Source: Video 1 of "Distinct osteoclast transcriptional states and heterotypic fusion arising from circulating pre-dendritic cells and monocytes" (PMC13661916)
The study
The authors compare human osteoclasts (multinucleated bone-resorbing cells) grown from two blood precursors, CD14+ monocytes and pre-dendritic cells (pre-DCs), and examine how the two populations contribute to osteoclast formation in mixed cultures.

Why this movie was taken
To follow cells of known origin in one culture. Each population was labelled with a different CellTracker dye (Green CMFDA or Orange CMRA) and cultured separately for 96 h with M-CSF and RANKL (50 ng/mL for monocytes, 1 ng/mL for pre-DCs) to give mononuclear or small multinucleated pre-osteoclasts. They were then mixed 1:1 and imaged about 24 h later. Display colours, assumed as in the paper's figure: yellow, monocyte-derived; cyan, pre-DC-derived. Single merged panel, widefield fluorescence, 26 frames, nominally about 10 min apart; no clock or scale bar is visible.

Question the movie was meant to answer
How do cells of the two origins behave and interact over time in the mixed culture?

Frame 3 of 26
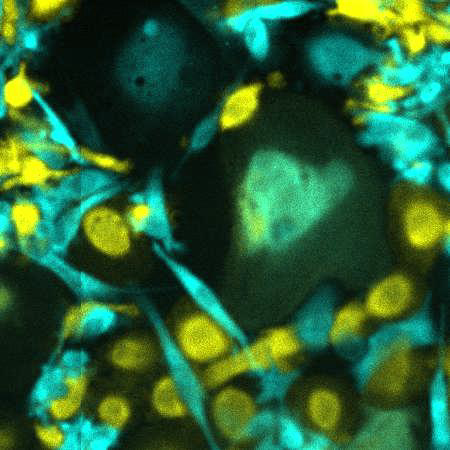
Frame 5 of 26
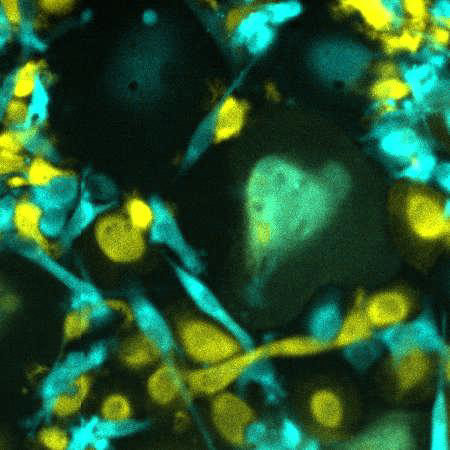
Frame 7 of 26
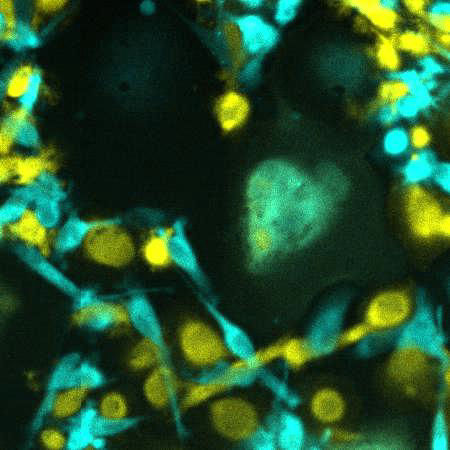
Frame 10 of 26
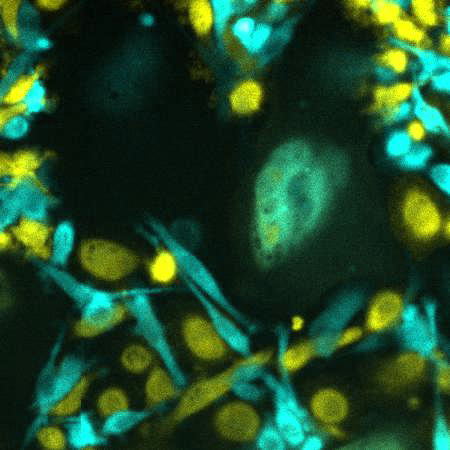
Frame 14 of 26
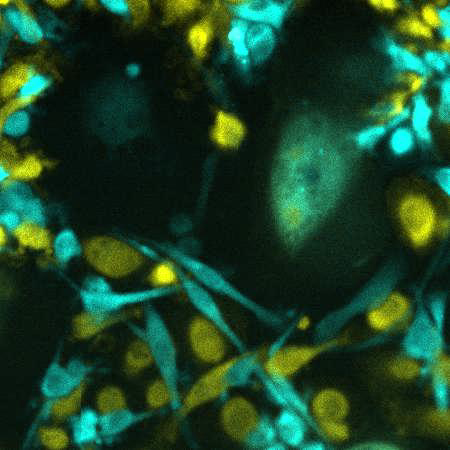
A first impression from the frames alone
Two large, already spread cells appear to fuse through their thin skirts, and mixing takes much longer than opening. Seen: the dark border between the skirts is bridged in about one interval around frames 6-7. Monocyte dye appears in the pre-DC-derived body, and that body then fades until its blend approaches the giant's periphery by about frame 14. Inference: fusion at the thin margin, with slow equilibration through a narrow neck or thin sheet. The background does not describe a mixed-origin giant merging with another large spread cell. Caution: the other large pre-DC-derived cell dims over the same frames, so part of the dye loss may come from flattening or focus. The gain of monocyte dye is the stronger evidence.

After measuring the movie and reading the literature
Mixed-origin giant osteoclast may merge with spread pre-DC cell
In one event in one movie, a large spread cell of pre-DC colour gains monocyte dye within about one frame while part of its border with a mixed-colour giant fades, which suggests that the two fused, although a small neighbouring monocyte cell could instead have supplied the dye.

This is one event in one movie. No membrane or nuclear label, section or second event can test it, and the one test of where the dye entered points away from the giant.

Osteoclasts grow by fusion. A giant carrying both dyes lies beside a second large, flat cell of pre-DC colour. The first reader proposed that they fuse through their thin skirts and that mixing is much slower than opening.

The gain of monocyte dye is real. Yellow in the upper-right body is flat for five frames, nearly doubles by frame 6 and stays up; the single control, an unfused giant at upper left, does not change. Brightness can mislead, so I measured how yellow rises with cyan within the body, a ratio unaffected by a uniform overlying sheet. It goes from about 0.03 to 0.16 in one interval and to 0.30 by frame 9, near the giant's 0.38. All 60 choices of region show the first jump. The ratio then dips at frames 10-11 and 14, so convergence is not smooth.

The border weakens in three of five strips by frame 8 and persists in two. From frame 5 to 6 the giant's top skirt gains cyan and its lower-right skirt loses yellow, although other skirt regions gain no cyan. Later the giant's thick body moves into the other cell's territory without a visible boundary.

Against this, the edge touching a monocyte cluster brightens first and most, and the margin facing the giant barely changes. A small monocyte cell could have supplied the yellow. The gain of about 8,700-15,300 units overlaps the smallest separate yellow objects, so amount cannot exclude it. It does not explain the border and skirt changes. Cluster glare is unlikely, because cluster yellow returns to its earlier level by frame 8 while the body stays yellow. I put fusion with the giant at about 58% and the small monocyte at about 27%.

The slow-mixing claim fails as stated. Most of the ratio rise takes 20-30 min, part of the border outlasts it, and the cyan fade is matched by the control. Dyes also stay uneven inside the giant itself, so a narrow neck is not needed. Published post-fusion stages last up to about an hour.

Fusion between two multinucleated cells is a standard category in human osteoclast time-lapse, and fusion at the lamella is known in a mouse line. The source text reports only monocyte precursors joining pre-DC osteoclasts. Its Figure 4 and supplement S2 could not be opened. What remains new is the origin of this one pair.

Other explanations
1. A small monocyte-derived cell from the adjoining cluster fused with UR and supplied the yellow; the giant joined separately, later or not at all: about 27%. For: the right edge rises first and most (Y 31 at f6) and the patch is gone at f7; the gain, about 8,700-15,300 units depending on window, is within reach of the smallest separate yellow objects (about 9,100-14,700), so amount does not exclude it; it is the event type the paper reports. Against: it does not explain border loss or skirt changes at f5-6, nor the high yellow share at the far left rim. Vanishing of one cluster cell could not be tested, because the cells merge into one object.
2. The giant's skirt slides over or under UR: about 7%. For: absolute Y matches the skirt, and a sheet also raises the rim share. Against: a uniform sheet adds no slope, and Y dips between the bodies.
3. Glare, bleed-through, focus or compression: about 6%. For: cluster yellow peaks at f6 (922 to 1132 thousand). Against: the cluster is back to 957 at f8 and 914 at f9 while UR's core stays at about 14; UL is flat.
4. Nanotube or vesicle transfer: about 2%; not testable here.
For the cyan fade alone, flattening or bleaching fits equally well (UL fades too).

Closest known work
Nearest: PMC6221100 (opened): 1,808 time-lapse fusions in human CD14+ osteoclasts; fusion of two multinucleated cells is a standard category (Fig. 2C) and broad contact is 45% of events. Same kind of event; no lineage dyes or mixing kinetics in passages read.
PMC13661916 (source; opened): same cells and dyes; monocyte precursor plus pre-DC osteoclast, not this pairing.
PMC5550915 (opened): zipper-like structure at the lamella, a main fusion structure between multinucleated RAW264.7 cells; matches a thin-margin site; one lineage.
PMC7554939 (review; opened): membrane fusion under 1 min, post-fusion stage a few minutes to about 1 h; covers the time course here.
PMC12558046 (opened): human osteoclasts fusing from a nanotube within 90 min; other route.
PMC6033910 (opened): two-colour mouse fusion reporter; no such mixing course found in passages read.
PMC4048669, PMC7589811 (opened): nothing on dye mixing found.
What is left as new: only the origins of the pair, one mixed-origin giant with one pre-DC-coloured spread cell, in one event.

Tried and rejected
Absolute cyan loss as a fusion clock: the UL giant fades too. Automatic peak tracking of UR in a wide window jumped to the bright cluster, so positions were set by eye. Yellow fraction in the dim gap depends on the floor. Skirt yellow fraction as proof of dilution was too variable. The amount argument against a monocyte donor was withdrawn: the gain (8,700-15,300) overlaps the smallest yellow objects. Searching for a vanished cluster cell failed because the cluster segments as one object. Block-wise dye gain as a stand-alone test has 13% false positives elsewhere (42 of 322). The giant's slope at f13 (0.19) is an unexplained outlier, probably a bright passing cell. Left-strip border steps after f9 were ignored because the thick body enters the window.

